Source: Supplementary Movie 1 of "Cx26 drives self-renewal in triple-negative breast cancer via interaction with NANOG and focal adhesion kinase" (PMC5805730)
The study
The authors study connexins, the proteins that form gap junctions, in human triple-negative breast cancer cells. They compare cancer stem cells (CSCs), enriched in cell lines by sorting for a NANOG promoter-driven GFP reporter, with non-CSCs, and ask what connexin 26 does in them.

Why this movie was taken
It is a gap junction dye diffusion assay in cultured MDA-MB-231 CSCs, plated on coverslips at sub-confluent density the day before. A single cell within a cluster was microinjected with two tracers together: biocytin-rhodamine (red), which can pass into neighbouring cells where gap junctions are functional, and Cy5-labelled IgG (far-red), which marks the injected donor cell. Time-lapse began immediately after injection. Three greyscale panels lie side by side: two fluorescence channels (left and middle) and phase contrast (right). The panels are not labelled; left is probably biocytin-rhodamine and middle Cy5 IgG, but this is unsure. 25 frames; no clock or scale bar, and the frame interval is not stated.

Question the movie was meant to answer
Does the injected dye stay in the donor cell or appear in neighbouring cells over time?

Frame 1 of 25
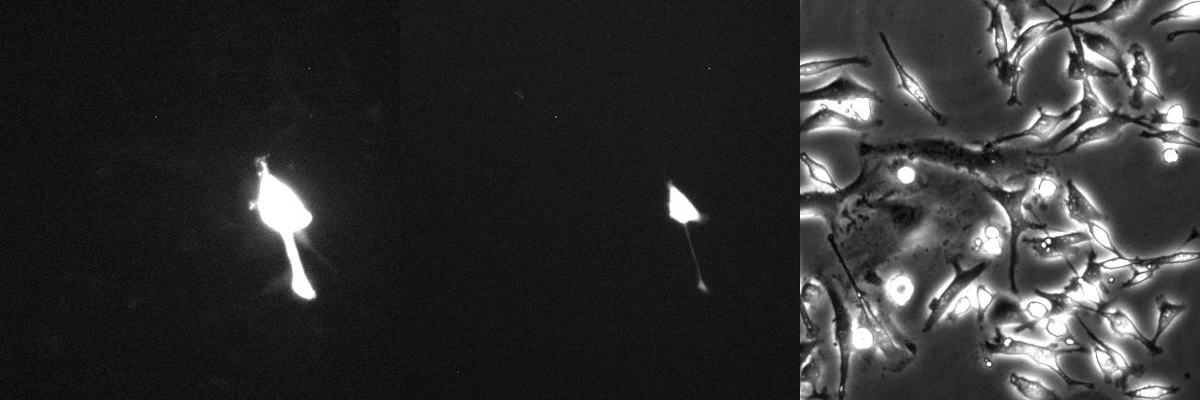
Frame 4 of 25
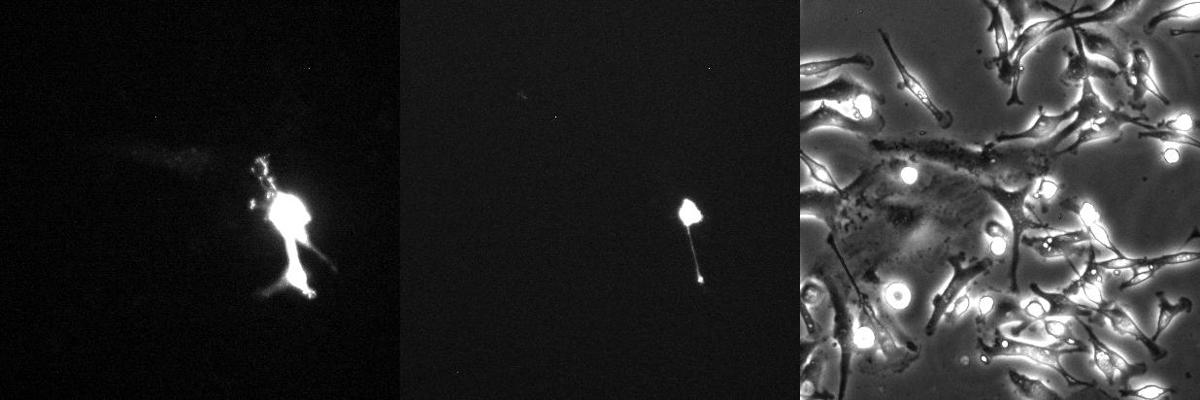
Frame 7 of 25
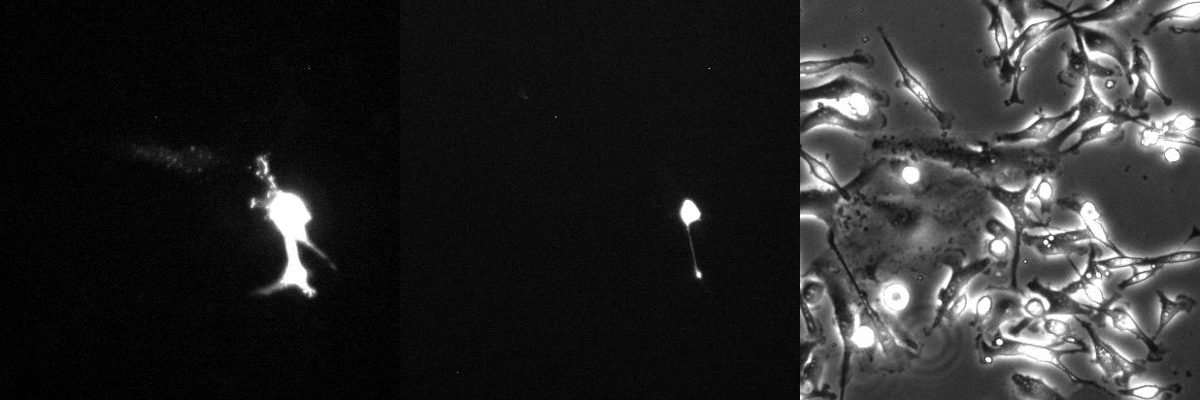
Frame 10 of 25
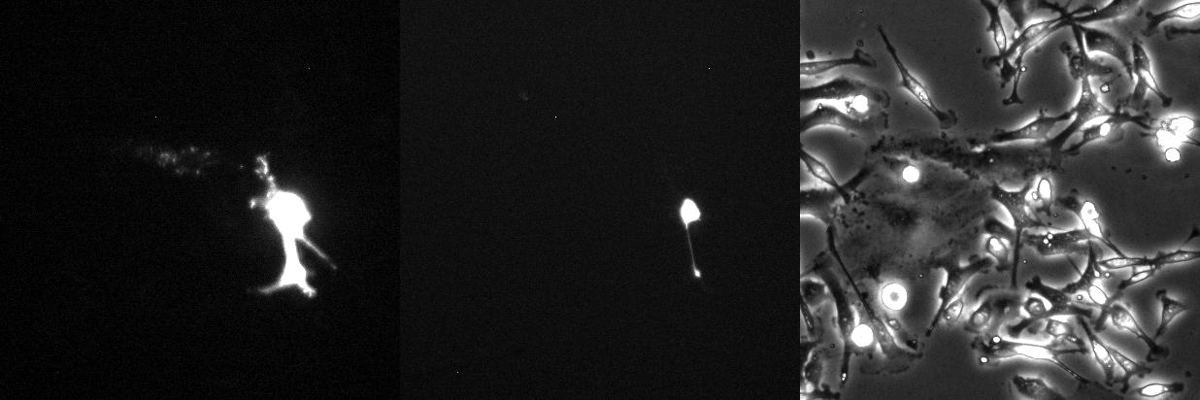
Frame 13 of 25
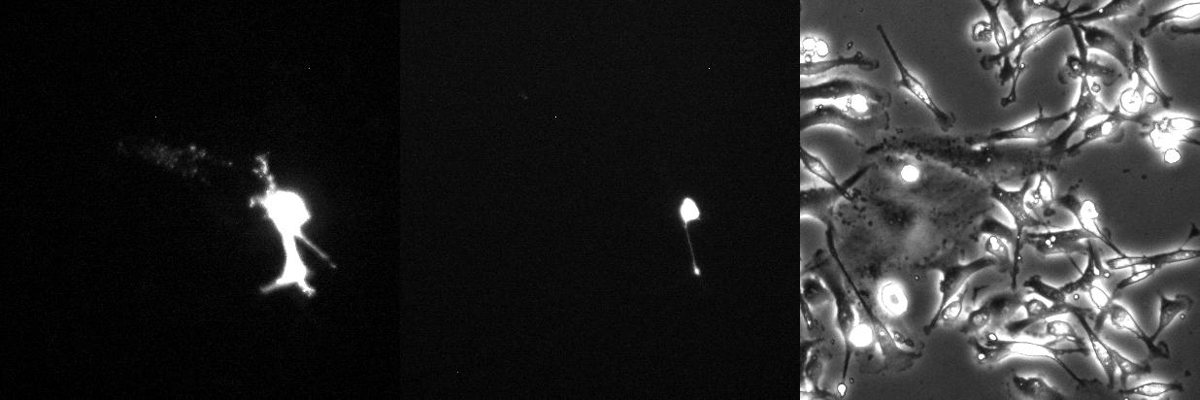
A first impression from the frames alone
A thread ending in a swelling may be a size-selective long-range contact: gap-junction-capped nanotube or residual division bridge. Seen: IgG fills a thin thread and stops at a small swelling, while the small tracer extends beyond it into a star-shaped outline. This target is among the strongest and earliest labelled, although its apparent link is remote. Established: some nanotube-like bridges end in connexin junctions, and sister cells can stay joined by a thin bridge before abscission. Inference: the tip may be a specialised contact passing small molecules and blocking IgG. A division bridge would give transfer without ordinary gap junctions. The broad small-tracer column along the thread may be glare or a neighbour's arm, so the contact may not be only at the tip.

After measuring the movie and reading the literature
No sign the thread's bulb is special
In one injected cancer cell, a thin arm filled with the large tracer ends in a bulb beside a star-shaped neighbour that slowly gains only the small tracer, but the arm lies along much of that neighbour and the red image is saturated there, so the movie cannot show where the dye crosses or that the bulb is a special contact.

The tests that would decide this cannot be run: there is no connexin or midbody stain, no blocker, no lineage, and the red channel is saturated at the bulb. One of my own arguments also failed on checking. I had taken the bulb's movement relative to the star's body as evidence against a junction. But from frame 5 to 25 the bulb moves up 15 pixels and patches on the star's upper arm move up too, 5 to 12 pixels except near its top, so the bulb may be attached to that arm.

What is seen comes from one injected cell, one thread and one star-shaped neighbour. In all 25 frames IgG fills a very thin thread and stops in a bulb. Red goes further, along a dark star-shaped cell that phase already shows in frame 1. Its left arm brightens from about 23 to 158 by frame 19. IgG there does not rise, though both dyed arms sit about one grey level above empty boxes.

The reading of a special long-range contact is not supported. The thread is not a remote bridge that touches only at its end. In frames 2 to 20, 45 to 79% of its measured pixels lie on dark phase, against 4 to 16% for the same line moved sideways; frame 1 gives 32%. The thread may itself be dark in phase, so this is an upper estimate. Dye could cross anywhere along this overlap. Nor is the star clearly favoured: it reaches half-maximum at frames 5 to 15 and a spindle neighbour at 5 to 9, depending on the region, and which one is brighter also depends on the region. This neither proves equal coupling nor shows an early target.

The upper red column is mostly glare, since it follows the thread when the thread bends; beside the bulb it is lopsided and includes the star.

The assay's rule that red without IgG means a neighbour has a weak point: remnants left as the donor shrank stay red and lose IgG. So the star outline might be donor lamella, but its own phase shape and gradual filling speak against this.

The simplest account, at about 60%, is a shortening donor process beside a neighbour that takes up small tracer by ordinary low-level coupling. Coupling and crossing site are inferred. The paper already reports limited transfer in this movie, and the figures opened do not show the experiment. Tubes ending in junctions that pass small dyes are known in carcinoma cells (PMC4063716). Nothing new is established; a junction at the bulb remains possible at about 10%.

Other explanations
1) Junction-ended nanotube, transfer at the bulb: about 12%. For: IgG stops, red continues, bulb sits beside the star and moves partly with its arm. Against: lateral overlap gives other crossing sites; no tip-first filling can be seen (saturated). 
2) Residual division bridge: about 5%. For: thin and straight at first. Against: swelling is terminal in IgG with no thread beyond; a wide-open bridge should pass dye fast (inference). No lineage. 
3) Star outline is the donor's own thin lamella: about 12%. For: donor remnants stay red while losing IgG (tuft red 235 to 250, IgG 30 to 8; upper-left 235/45 to 234/6, f1 to f2 or later), so red without IgG does not prove a second cell. Against: separate phase outline and gradual filling. 
4) Spilled or leaked dye taken up: about 8%. Against: the off-target box stays dark; not tested cell by cell. 
5) Glare only: about 3%. Explains the upper column, not the left arm, which rises away from the thread.

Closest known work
Nearest: PMC4063716 (opened), laryngeal carcinoma tubes joined by Cx43 junctions, passing small dyes and not 3 kDa dextran. Same: a small tracer passes and a large one stops; differs: junctions were stained and conductance measured. 
PMC4710989 (opened): HeLa tubes, some from division or dislodgement, open, closed or junction-containing; the same alternatives, measured. 
PMC3469499 (opened): Cx43 at nanotube-astrocyte contacts; says earlier such nanotubes lacked dye coupling. 
PMC7601615 (opened): Cx43 controls nanotubes in breast cancer lines; MDA-MB-231 has fewer. 
PMC5651011 (opened): review. 
Source PMC5805730 (opened): limited transfer only. 
Left as new: nothing established.

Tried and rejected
Withdrawn after checking: (a) bulb slides along the star, so no fixed junction (the arm moves too); (b) the grey strip exposed in late frames as the star's upper arm (in phase the dark arm stays under the thread and the strip is bright); (c) equal timing of star and spindle (depends on region). Rejected: global gain change; IgG rise in the star arm (slope p 0.73); broad upper column as only a neighbour's arm (it bends with the thread). Could not be run: red:IgG ratio in the donor (saturated), tip-first filling (saturated). Searches for dye passage through residual division bridges found nothing directly comparable.

